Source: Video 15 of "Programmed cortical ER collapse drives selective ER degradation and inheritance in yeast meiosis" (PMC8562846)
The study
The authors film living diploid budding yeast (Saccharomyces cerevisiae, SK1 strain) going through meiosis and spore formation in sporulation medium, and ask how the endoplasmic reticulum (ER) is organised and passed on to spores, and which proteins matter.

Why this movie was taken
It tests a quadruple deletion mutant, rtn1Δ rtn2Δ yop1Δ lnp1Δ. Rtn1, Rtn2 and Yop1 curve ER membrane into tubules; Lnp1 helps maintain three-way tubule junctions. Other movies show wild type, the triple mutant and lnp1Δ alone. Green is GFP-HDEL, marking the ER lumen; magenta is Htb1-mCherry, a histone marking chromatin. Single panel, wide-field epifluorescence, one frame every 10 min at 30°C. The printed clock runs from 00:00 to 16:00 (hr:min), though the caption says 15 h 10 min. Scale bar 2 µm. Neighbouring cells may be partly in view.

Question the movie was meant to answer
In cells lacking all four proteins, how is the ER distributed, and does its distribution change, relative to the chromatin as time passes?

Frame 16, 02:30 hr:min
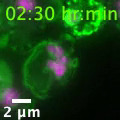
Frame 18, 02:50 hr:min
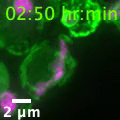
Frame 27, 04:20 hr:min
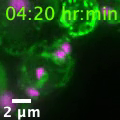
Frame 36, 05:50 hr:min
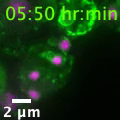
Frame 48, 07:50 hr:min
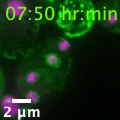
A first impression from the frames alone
Unequal ER inheritance appears to arise when two nearly touching nuclei move apart. Frames: the pair almost touches at frames 27-28 with a large ER body beside it. As the nuclei separate (frames 31-36), nearly all of that body stays with the inner nucleus and the outermost keeps a faint rim. The imbalance then lasts to the end. Inference: ER may be allotted in one short event, probably by which prospore membrane closes around the shared mass, rather than by slow accumulation. A single sheet-like mass that cannot be subdivided without tubule shapers would give winner-takes-all sharing.

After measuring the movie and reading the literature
Uneven ER in one mutant cell, origin unresolved
In the one available cell lacking four ER-shaping proteins, one of two neighbouring spore nuclei ends with most of the visible ER and its lead grows as the two move apart, but the movie does not show whether a shared mass was handed over, whether ER was lost from the other nucleus, or whether focus plays a part.

Each of the four nuclei made in yeast meiosis is wrapped by its own new membrane, which encloses nearby ER. The first reader proposed that, in a cell lacking four ER-shaping proteins, two nearly touching nuclei shared one ER mass and one took nearly all of it as they parted.

What cannot be tested comes first. There is no spore-membrane marker, no full depth series and only one cell of this genotype. Cause and mechanism are untested.

What is seen, in one of one cells: two upper nuclei come within about 0.8 um at frame 27 and separate. The inner one ends with more ER, and the difference lasts. The cell is unsaturated.

My first draft said the imbalance clearly predated separation. A better ring measure, limited to pixels inside the cell, does not bear that out. The inner share is 0.57-0.59 before close contact, 0.65 at frames 27-30, 0.72 at 31-36 and 0.77 at 37-48. It steps up near frame 32, as the reader's timing suggests, and then continues to creep upward. A bright mass also spans both nuclei at frames 25-26, which allows a shared origin.

Other measurements speak against a simple handover. From frame 27 the large body lies on the far side of the inner nucleus, while a separate patch beside the outer nucleus shrinks from 66 to 24 pixels by frame 31 and is undetected after 33. A lower nucleus carries an equally bright body at frames 28-32 and then loses much of it. Several bodies, with later fading, fit retention or loss better than one indivisible sheet. In wild type nearly all spore membranes have closed by about 100 min after collapse; my matching puts the step at about 130 min, but the mutant's timing is unknown. Focus shifts could add to any of this.

The lasting imbalance was seen in none of five control pairs in three movies. A wild-type pair that nearly touched and separated stayed at 0.50-0.53. The triple mutant begins as uneven as this cell but evens out, so early unevenness is not special to the quadruple mutant.

Fig. 3E shows this cell and its uneven masses, but marks only retained cortical ER. Unequal ER after loss of a reticulon is already reported in human mitosis (PMC13337110). What remains is a single-cell lead. Full stacks of many tetrads with membrane and homozygous ER markers would decide.

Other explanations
(1) The reader's shared mass captured by one spore, about 20% (raised from 8%). For: spanning mass at frames 25-26 and step at 31-32. Against: far-side body from frame 27, at least three ER bodies rather than one, continued later change, probable lateness relative to WT closure. (2) Focus, about 20%, and likely a contributor: the figure is a maximum projection of three central slices, and the large body appears between frames 26 and 27. Against: the outer nucleus stays visible for hours with a dim rim. (3) Spore-specific turnover or new GFP-HDEL synthesis, including a heterozygous marker, about 15%. For: heterozygous Rtn1-GFP gives 2 bright : 2 dim spores (Fig. S4 C-E); the lower body is lost. Against: WT pairs stay even to frame 44. GFP-HDEL zygosity is in Table S1, not available. (4) Bleed from the bright neighbour would brighten the outer nucleus, so it cannot make this imbalance.

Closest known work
Nearest opened: PMC13337110. RTN4 knockout HeLa cells share ER unequally between telophase daughters, with statistics. Same: loss of a reticulon, unequal ER. Different: human mitosis, centrosomal mechanism. Left as new here: one yeast tetrad with a lasting uneven pair, without replication. PMC8562846 (opened, source): same cell, no per-spore comparison in the passages read. PMC8546617 (opened): Podospora rtn1 deletion gives uneven ascospores through nuclear segregation defects; no per-spore ER measure in the passages read. PMC10890087 (listing only): prospore-membrane closure captures the nucleus and some cytoplasm.

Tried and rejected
My first claim that unevenness clearly precedes separation (weakened by). The body-position test of a check, whose box excluded y<46 (replaced by). Early inequality as specific to this mutant: V12 starts as uneven (0.61 raw; four-nucleus share 0.39 v 0.39-0.42 here) and V12 raw max/min reaches 1.54 against 1.46 here. Saturation (0%), repeated frames and neighbour bleed rejected. Laplacian focus measure indecisive. Automatic nucleus picking sometimes took neighbours or the scale bar.

